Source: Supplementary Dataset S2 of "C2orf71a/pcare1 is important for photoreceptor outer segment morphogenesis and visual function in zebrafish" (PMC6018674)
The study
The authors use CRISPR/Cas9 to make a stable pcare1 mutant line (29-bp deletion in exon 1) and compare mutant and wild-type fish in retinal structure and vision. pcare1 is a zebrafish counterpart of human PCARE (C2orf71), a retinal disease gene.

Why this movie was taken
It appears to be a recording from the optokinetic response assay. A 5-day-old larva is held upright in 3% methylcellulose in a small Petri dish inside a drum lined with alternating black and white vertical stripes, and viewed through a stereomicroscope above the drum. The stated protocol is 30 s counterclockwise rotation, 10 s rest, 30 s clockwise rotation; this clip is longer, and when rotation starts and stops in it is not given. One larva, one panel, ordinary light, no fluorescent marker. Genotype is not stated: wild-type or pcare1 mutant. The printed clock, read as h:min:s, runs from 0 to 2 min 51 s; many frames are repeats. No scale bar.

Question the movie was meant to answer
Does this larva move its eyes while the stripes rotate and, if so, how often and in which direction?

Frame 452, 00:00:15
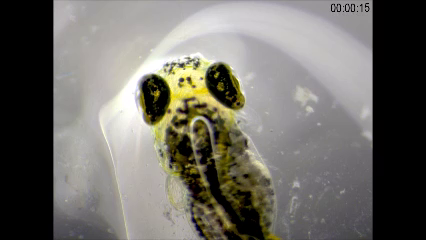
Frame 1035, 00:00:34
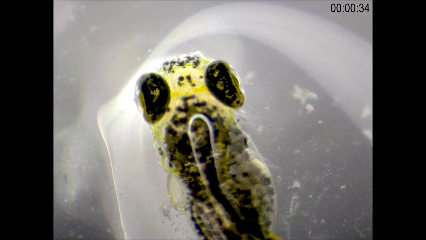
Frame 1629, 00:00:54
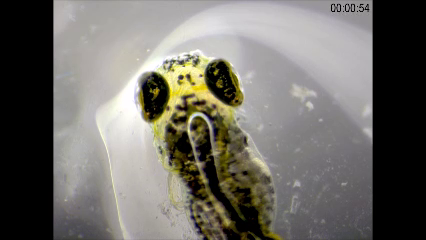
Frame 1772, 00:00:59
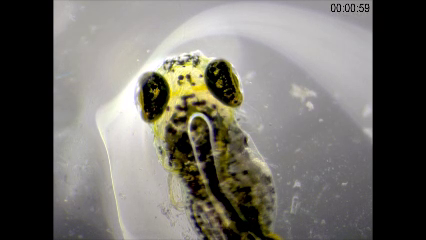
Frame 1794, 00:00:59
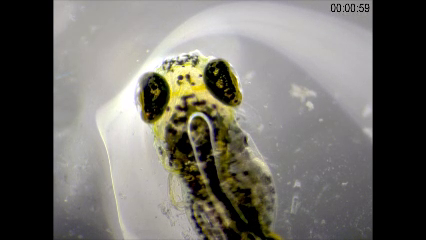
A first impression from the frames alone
The outward-moving (abducting) eye leads in each direction, while the inward-moving (adducting) eye lags, yet fast convergence is preserved. Seen: in the two leftward turns the left eye abducts about 4.5 and 8 degrees while the right eye adducts by less than about 1. In the last rightward turn the right eye abducts about 10 degrees and keeps turning to about 2:38, while the left eye adducts only about 6 and nearly stops after 2:27. The second turn looks equal, but part of the left eye's share came with the twitches. Read this way, the odd one-eyed response may be one rule: adduction is weaker. Known: conjugate adduction uses abducens internuclear neurons to drive the medial rectus, and larval zebrafish often favour temporal-to-nasal motion, which here reaches the lagging eye. Inference: internuclear or medial rectus drive may be weak during slow conjugate gaze, although both eyes flick nasally at 0:59. Alternatives are the right eye's inward resting posture, a small nasal range, or body roll distorting the projected angles.

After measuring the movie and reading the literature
Eyes turn inward less, mostly one eye
In one weakly responding zebrafish larva, the eye turning outward moved clearly further than its partner in three of four inferred stripe rotations, mainly because the right eye hardly turned inward, and the cause cannot be told from this film.

What could not be tested comes first. The drum is not in view, each eye was not stimulated alone, roll was not corrected, and genotype is unstated. Everything below is one larva and four inferred rotation windows.

The question is whether the outward-turning eye follows the stripes better than the inward-turning eye. I tracked each eye against the head in two ways. Timing was borrowed from the sister movie S1, whose nystagmus starts and stops match the kinks in this larva's traces. Sliding the schedule along the trace almost never fitted as well (1-2 of 573 shifts including the true one), though I had already seen the trace.

The observation holds in 3 of 4 windows. Leftward, the left eye abducted 4.3 and 7.6 degrees while the right adducted 0.3 and 1.4. In the last rightward window the right abducted 10.3 and the left adducted 4.8. In the second window the two eyes were equal, or the adducting one led, depending on method; before the twitch the abducting eye was slightly ahead.

Some measurements favour the first reader's rule more than I first allowed. Both eyes start more slowly inward than outward, mildly in the left (0.55-0.66) and strongly in the right (0.16-0.19), and a constant gain per eye does not remove the difference (0.27-0.36). Others go against it. The left eye still adducts 4.5-6.6 degrees, and S1 shows the opposite tendency, about 1.27.

The mechanism is untested. The right eye began its first window about 20 degrees nasal, which may leave little room; yet in the third window it stopped near 16.5, and the left eye reached 26. A simple nasal stop therefore fails as the sole cause. The contrast with convergence is weak. Both flicks are nasal in both eyes, but the first comes with a head jerk, and carries the right eye no further nasal than slow movement does. The right eye drifts nasally in inferred rests, possibly passively.

The paper plots only counts of eye movements. The closest known result is in saccades: in large conjugate ones the abducting eye typically moves further, and adduction differs between conjugate and convergent saccades (PMC7618497). Outward saccades are also larger in the dark (PMC5050213), and optokinetic yoking is loose (PMC8233042). What remains new is a single example of outward bias in slow tracking.

I favour nasal posture and loose coupling in a poor responder (about 50%); weak adduction drive is about 20%. Matched starting positions, one-eye stimulation and genotyped siblings would decide.

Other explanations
1. Weak central or muscular adduction drive (the first reader's mechanism). For: 3 of 4 windows; both eyes slower inward by early speed; gain-cancelled ratio 0.27-0.36. Against: W2 excursions equal or reversed; left peak adduction 4.5-6.6 degrees is close to its own abduction in W1; absent in S1. 'Convergence preserved' is not shown as a dissociation: the right eye's flick reaches -1.3 where slow movement reaches about -3.3, and it comes with a head jerk. About 0.2.
2. Right-eye vision or leftward (temporal-to-nasal) drive reduced on the right. For: missing response is right eye, leftward, 2 of 2. Against: right eye follows rightward, though it may be yoked. Needs one-eye stimulation. About 0.15.
3. Roll distorting projected angles. For: left outline area falls about 10%, and the methods differ by up to about 45% for left-eye amplitudes; no roll-corrected test was possible. Against: roll is slow while kinks are sharp and follow the schedule. It makes the W2 and W4 ratios uncertain, not W1 and W3. As sole cause about 0.1.
4. Drift unrelated to the drum. Against: 4 of 4 windows start with the correct direction; shift test. About 0.05.

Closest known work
Nearest: PMC7618497 (opened): in large conjugate saccades of stationary larvae the abducting eye typically moves further, and adducting movements have different kinematics in conjugate and convergent saccades, with the medial rectus pulse poorly matched in large conjugate ones. Same: outward eye leads, and inward movement differs between conjugate and convergent use. Differs: fast saccades in many larvae; here slow tracking in one.
PMC5050213 (opened): saccades in the dark are larger nasal-to-temporal, 8 of 9 larvae, and drifts differ between directions; separate control of each eye proposed.
PMC8233042 (opened): optokinetic eyes less yoked than thought; no adduction rule in passages read.
PMC6936144 (opened): abducens motor and internuclear neurons and monocular coding; eyes mostly conjugate.
PMC8209155 and PMC6910917: abstracts only.
Left as new: only that such an outward bias appears in slow, nystagmus-free tracking, in 3 of 4 windows of one larva.

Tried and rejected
Splitting the trace at eye reversals made the adducting eye seem to start first in 5 of 5 turns; aligned to S1 timing, most of those early starts fall in rests and are recentering drift, so dropped. My earlier statement that only the right eye is affected was narrowed: the left eye is also slower inward (0.55-0.66). A simple nasal-stop account fails in W3. Background brightness gave no drum signal. Thresholding S1's left eye failed and was replaced by registration; S1 fits before about frame 1500 are poor, and excluding them changes 1.27 to 1.25.

